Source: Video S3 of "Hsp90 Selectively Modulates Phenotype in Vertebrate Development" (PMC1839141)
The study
The authors partially reduce Hsp90 function in zebrafish embryos, using chemical inhibitors (radicicol or 17AAG) or morpholinos, and examine development in wild-type and mutant strains.

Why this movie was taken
It is one of a set of short movies documenting the heart in live embryos, including a normal example for comparison. This embryo was treated with the Hsp90 inhibitor 17AAG from 30% epiboly (about 4.6 h postfertilization); treatments were left overnight at 28 °C and then washed out. According to the methods, hearts were viewed from the ventral side in partially anaesthetised live embryos at 48-72 h postfertilization under an inverted microscope. The movie is a single greyscale transmitted-light panel, with no fluorescent marker and no labels. The strain, exact age and drug dose of this embryo are not stated (3.3 µM was used for most wild-type treatments at this stage, with other doses also tested). No clock, frame interval or scale bar is given; the movie has 100 frames.

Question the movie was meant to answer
What do the form and left-right arrangement of the heart look like in an embryo treated this way?

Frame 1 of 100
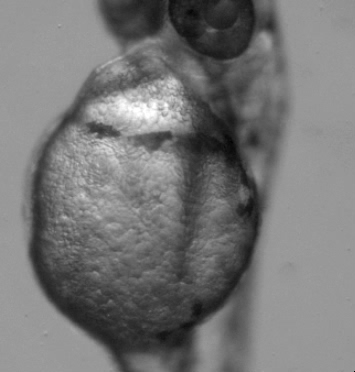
The embryo's heart is the system here: a two-chambered tube under the head, just in front of the yolk. Normally, blood draining over the yolk and from the body enters the atrium, passes to the ventricle and leaves through the outflow tract toward the gill arches. In zebrafish generally, left-sided Nodal signalling biases the tube to jog left, and it then loops so that the ventricle lies to the right of the atrium. Hsp90 helps many signalling proteins fold and stay stable, so inhibiting it with 17AAG from before gastrulation could disturb axis formation, the migration and fusion of heart precursors, or looping. The movie asks what heart form and sidedness result.

The embryo is past early organ formation: its eyes are darkly pigmented with clear lenses, and melanophores have spread over the yolk, which fits the stated 48-72 h. It still carries a large yolk, and the trunk runs along one flank, so the view is oblique rather than squarely ventral. The translucent tissue between the eyes and yolk is probably the pericardial region, but I cannot separate atrium from ventricle in this still. Beating should identify the chambers; the deep furrow down the yolk may be a fold or a flow channel, which movement could also resolve.

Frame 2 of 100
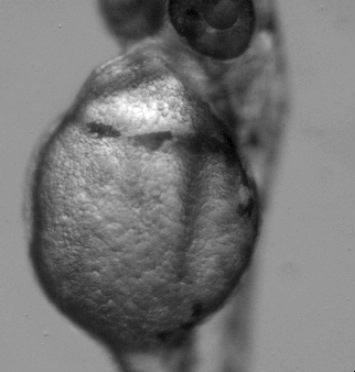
The heart is caught mid-beat. A rounded chamber under the head, whose rear edge overlaps the crest of the yolk, is shrinking: that edge draws back and uncovers bright yolk. At the same time the inflow corner, where the heart meets the yolk on the flank away from the trunk, darkens, as expected if red cells are refilling it. Eye and yolk melanophores hold their places, so this is the heart's own motion. The two parts changing in opposite directions are the first hint of two chambers, but one interval cannot say which is atrium and which is ventricle, so looping direction remains open.

Fine grain on the yolk flank away from the trunk shifts headward, toward that inflow corner. These are probably red cells in the broad common cardinal vein, which in zebrafish of this age returns blood to the heart. The dark furrow down the yolk keeps its shape, slightly favouring a fixed feature over a flow channel.

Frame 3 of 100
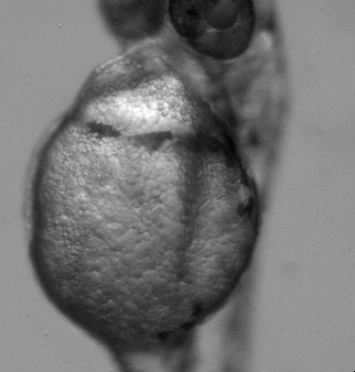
The rounded chamber at the yolk crest finishes drawing in over this interval, leaving more of the bright yolk bare behind it, while the inflow corner on the flank away from the trunk reaches its darkest, probably because it is now full of red cells. One part emptying as the other fills is what two chambers in series would do. Since venous blood reaches the inflow corner, that part is the better candidate for atrium or inflow tract and the rounded one for ventricle, but this is still a partial beat and the looping direction is unresolved.

Grain on the yolk flank away from the trunk keeps moving headward, so blood is still draining into the inflow corner. Nearby melanophores and the coarse cobbles of the bright yolk just behind the heart hold their places, so those cobbles are probably yolk or its covering, not blood. The furrow is unchanged.

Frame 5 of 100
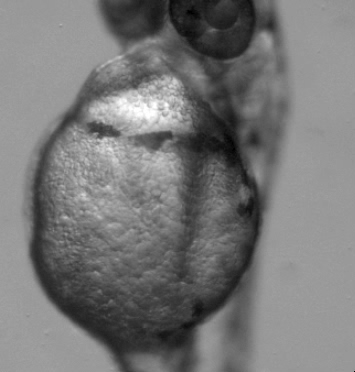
The heart is between beats. The rounded chamber stays drawn in and the inflow corner stays dark, while the grain on the flank away from the trunk, which was streaming headward two frames ago, has nearly stopped. Venous blood is therefore probably held up behind a full atrium or inflow tract, waiting for the next contraction. Small changes in mottle continue along the heart's border with the yolk, as expected of blood cells or wall still settling.

Further back the return does not stop: on the trunk side of the furrow the fine grain moves from the trunk side toward the opposite flank, beside melanophores that do not move. That fits red cells crossing the front of the yolk toward the inflow corner. The bright yolk's cobbles and the furrow stay in place, and the looping direction is still unresolved.

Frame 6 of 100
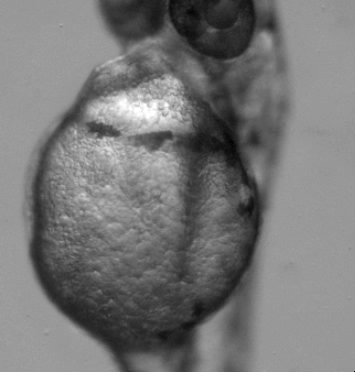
The atrium or inflow tract probably contracts in this interval. The inflow corner on the flank away from the trunk lightens abruptly, as if red cells had been expelled, and the rounded chamber's edge starts to darken and push back over the yolk crest as though filling. This is the first handover of blood between two chambers that can be followed: inlet empties, next chamber fills. It matches the known order in 2-day zebrafish, where contraction starts at the venous pole, continues in the atrium and is followed by the ventricle (PMC3473062). The rounded chamber is therefore probably the ventricle, although no boundary between the two is distinct in a single frame.

Some of the outlines at the yolk crest change because the filling chamber moves over fixed yolk; the lower cobbles stay put. On the trunk side of the furrow, grain again moves toward the opposite flank, so blood crosses the yolk on both sides of it.

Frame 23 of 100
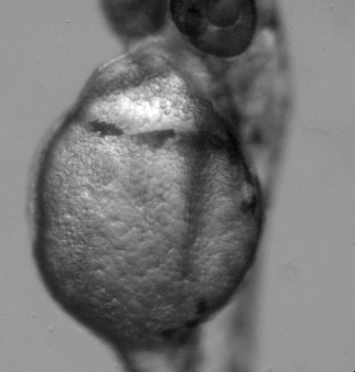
The heart beats to a steady rhythm. The inflow corner, probably atrium, empties at frames 6, 14 and 21, and each time the rounded chamber, probably ventricle, reaches its fullest about one frame later, so one beat lasts seven to eight frames and every inlet contraction is passed on. The rounded chamber fills within a frame or two and then draws in more slowly. By frame 23 it is shrinking again while the inlet refills. There is no visible swelling and no stalled pool of cells, although with no frame interval I cannot turn this into a heart rate.

Venous return has a clear direction. Red cells stream from the trunk side across the front of the yolk, pass over the furrow without a break, and turn headward on the opposite flank to reach the inlet. The arched streaks on the trunk side are part of this one broad, thin sheet, which strengthens its identity as a common cardinal vein. The furrow is crossed by the flow, so it is not its channel. Larger cobbles near the yolk crest persist as fixed yolk.

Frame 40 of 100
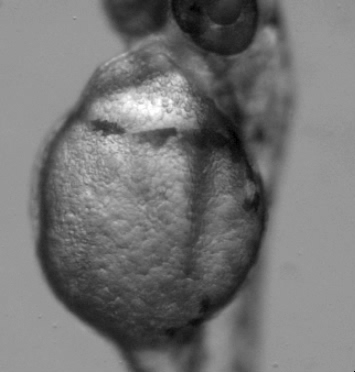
The heart holds its rhythm: the inlet empties again at frames 29 and 36, and the rounded chamber is at its fullest one frame later each time, with the same seven- to eight-frame spacing as before. At frame 40 the rounded chamber has nearly drawn in and the inlet is refilled. Neither the heart nor the space around it has visibly swollen, and no pool of cells has built up at the inlet, so at least no obvious backlog is forming.

Red cells keep crossing from the trunk side over the furrow toward the opposite flank. Their path is quickest over the middle of the yolk, about a tenth of an eye's width per frame, and roughly half that on the trunk side, where they form arched streaks. The smooth yolk mound just tailward of this stream stays put, so the flow keeps to one band behind the melanophore row. The whole embryo has shifted slightly, which is not heart motion.

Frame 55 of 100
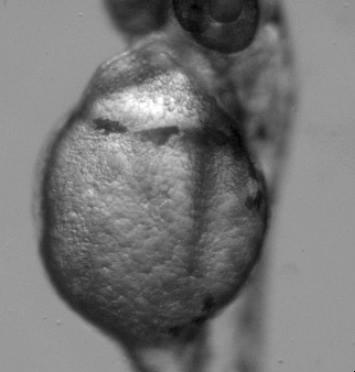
The two-chamber beat continues unchanged, with the inlet emptying at frames 44 and 51 and the rounded chamber filling at once after each. The compact dark patch at the yolk crest is that chamber at its fullest, and the looser mottle is the yolk uncovered as it draws in. Its near wall moves away from the inlet during each emptying, as expected if the probable ventricle squeezes blood onward from the inlet side. No progressive swelling is visible, although a mild defect already present at the start would not show up this way.

Venous return is pulsed mainly at the heart end. On the flank away from the trunk the red cells run headward for about three frames just after the inlet empties, then almost stop, and by frame 55 they are slowing again. On the trunk side of the furrow speed changes only slightly through the beat, so the switch between streaks and specks there is more likely changing cell spacing than strong pulsing. The treated embryo therefore sustains a coordinated beat and circulation.

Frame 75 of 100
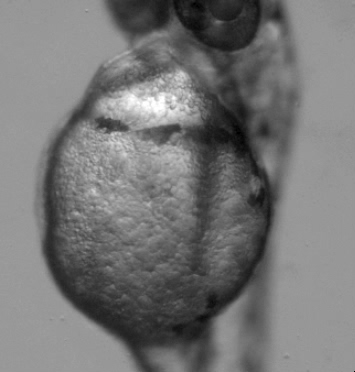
The heart shows no sign of failing: the inlet empties at frames 58, 66 and 73, and the rounded chamber, probably ventricle, fills within about a frame each time. No beat is dropped and the spacing stays at seven to eight frames, so the handover from one chamber to the next remains one-to-one. At frame 75 the inlet is refilling, and red cells on the flank away from the trunk are in their headward rush. The rush follows each emptying of the inlet, so atrial relaxation probably lets the waiting venous blood in.

On the trunk side of the furrow, arched streaks and looser specks continue to move toward the opposite flank at nearly constant speed. The furrow and the larger yolk cobbles persist, as expected of fixed structures. Neither swelling nor a pool of stalled cells has appeared. The chambers can be told apart by their timing, inlet on the flank away from the trunk and ventricle toward the trunk side, but the oblique view still has to be allowed for before calling a looping direction.

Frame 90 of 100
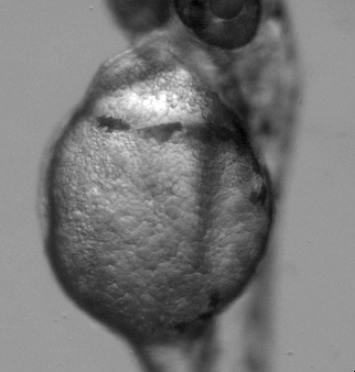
The heart goes on beating in the same order as the movie nears its end. The inlet empties at frames 81 and 88, and the compact dark patch at the yolk crest at frame 89 is the rounded chamber, probably ventricle, at its fullest. By frame 90 it is already drawing in, which is why the dark patch is so brief. Filling takes a frame or two and emptying most of the rest of the beat. The tissue under the head keeps its outline, with no visible swelling or pool of stalled cells, which excludes an obvious backlog but does not measure output.

Red cells still cross the yolk from the trunk side toward the opposite flank, then run headward to the inlet in a rush after each of its contractions. The probable atrium thus lies on the flank away from the visible trunk, and the probable ventricle toward the trunk and the nearer eye. This is an arrangement of two chambers in series, not a heart in which only one moving part can be found, though the obliqueness keeps left and right uncertain.

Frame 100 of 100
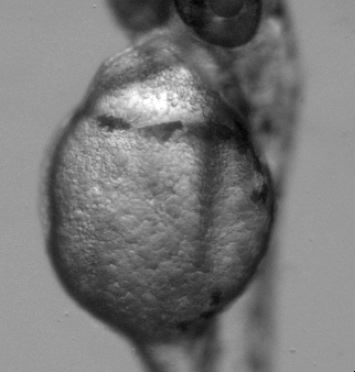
The heart finishes the movie as it began, with a last contraction of the inlet at frame 96. That makes thirteen beats in the hundred frames, one every seven and a half frames, none missed, each followed by filling of the rounded chamber. Blood still flows from the trunk side across the yolk to the opposite flank and headward into the inlet.

The thin, translucent rim standing off the yolk on that flank carries moving grain headward, so it is at least partly the venous blood space under the skin. It does not widen, which gives no sign of growing oedema.

This 17AAG-treated embryo has a two-chambered, rhythmically beating heart. In the study's normal example, shown head up from the opposite side, the inlet and the next chamber lie in mirror image to this one. If both images have the same handedness, the atrium here lies to the embryo's right and the ventricle to its left, the reverse of normal. The oblique view could exaggerate this, so reversed looping is probable, not proved.

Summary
The embryonic heart receives venous blood that has crossed the yolk, and pumps it through atrium and ventricle toward the gill arches. This embryo, exposed to 17AAG from before gastrulation, has pigmented eyes and a working circulation. Its heart beats regularly: thirteen beats in 100 frames, one every seven and a half frames, none dropped. In each beat the inflow corner on the flank away from the trunk, probably atrium, empties abruptly (frames 6, 14, 21 and so on to 96), and a rounded chamber overlapping the yolk crest, probably ventricle, is fullest about one frame later and then draws in more slowly. Red cells, probably in the common cardinal veins, stream from the trunk side across the front of the yolk and turn headward on the opposite flank into the inlet. They cross the dark furrow without a break, so the furrow is not their channel. No progressive swelling or pooling of blood appears by frame 100. The slow displacement of the whole embryo is drift, not heartbeat or growth. With no frame interval, neither heart rate nor flow speed can be given in absolute terms.

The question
The heart has two chambers beating in series, though no boundary between them is distinct in any single frame and no outflow tract can be followed; they are told apart by timing and by where venous blood enters. The order, inlet then rounded chamber, matches the sequence known in 2-day zebrafish (PMC3473062). The probable atrium lies away from the visible trunk flank and the probable ventricle toward it. In the study's normal example, where the ventricle is stated to lie to the right of the atrium, the layout on screen is the mirror image of this one; a radicicol embryo labelled heterotaxic shows the same layout as here. If the images share one handedness, this heart is probably looped in reverse. Confidence is moderate: both this embryo and the normal one are oblique and turned opposite ways, so depth could be mistaken for left-right position. One embryo also cannot show that 17AAG caused it.

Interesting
1. The probable reversal of atrium and ventricle comes with a regular, one-to-one beat. Early Hsp90 inhibition might therefore disturb sidedness while sparing contraction; confidence is moderate for the reversal, low for the cause. Square ventral views of treated and control siblings with a myl7 reporter, scored blind, plus southpaw expression at somite stages, would test it.

2. Venous return is strongly pulsed next to the heart and nearly steady on the trunk side of the furrow. On the far flank red cells rush headward for about three frames after the inlet empties, then almost stop until the next beat. Atrial relaxation probably admits the waiting blood, with the wide vein as a reservoir; confidence is high for the pulsing, moderate for the mechanism. High-speed imaging of gata1-labelled red cells with a heart reporter would test it.

3. The translucent rim on the flank away from the trunk carries grain moving headward and keeps its width, so it is at least partly a blood space; mild oedema alongside it cannot be excluded. A kdrl reporter or microangiography would show how much of it is vessel. The fixed furrow may be a yolk deformity or a mounting fold; remounting would separate these.

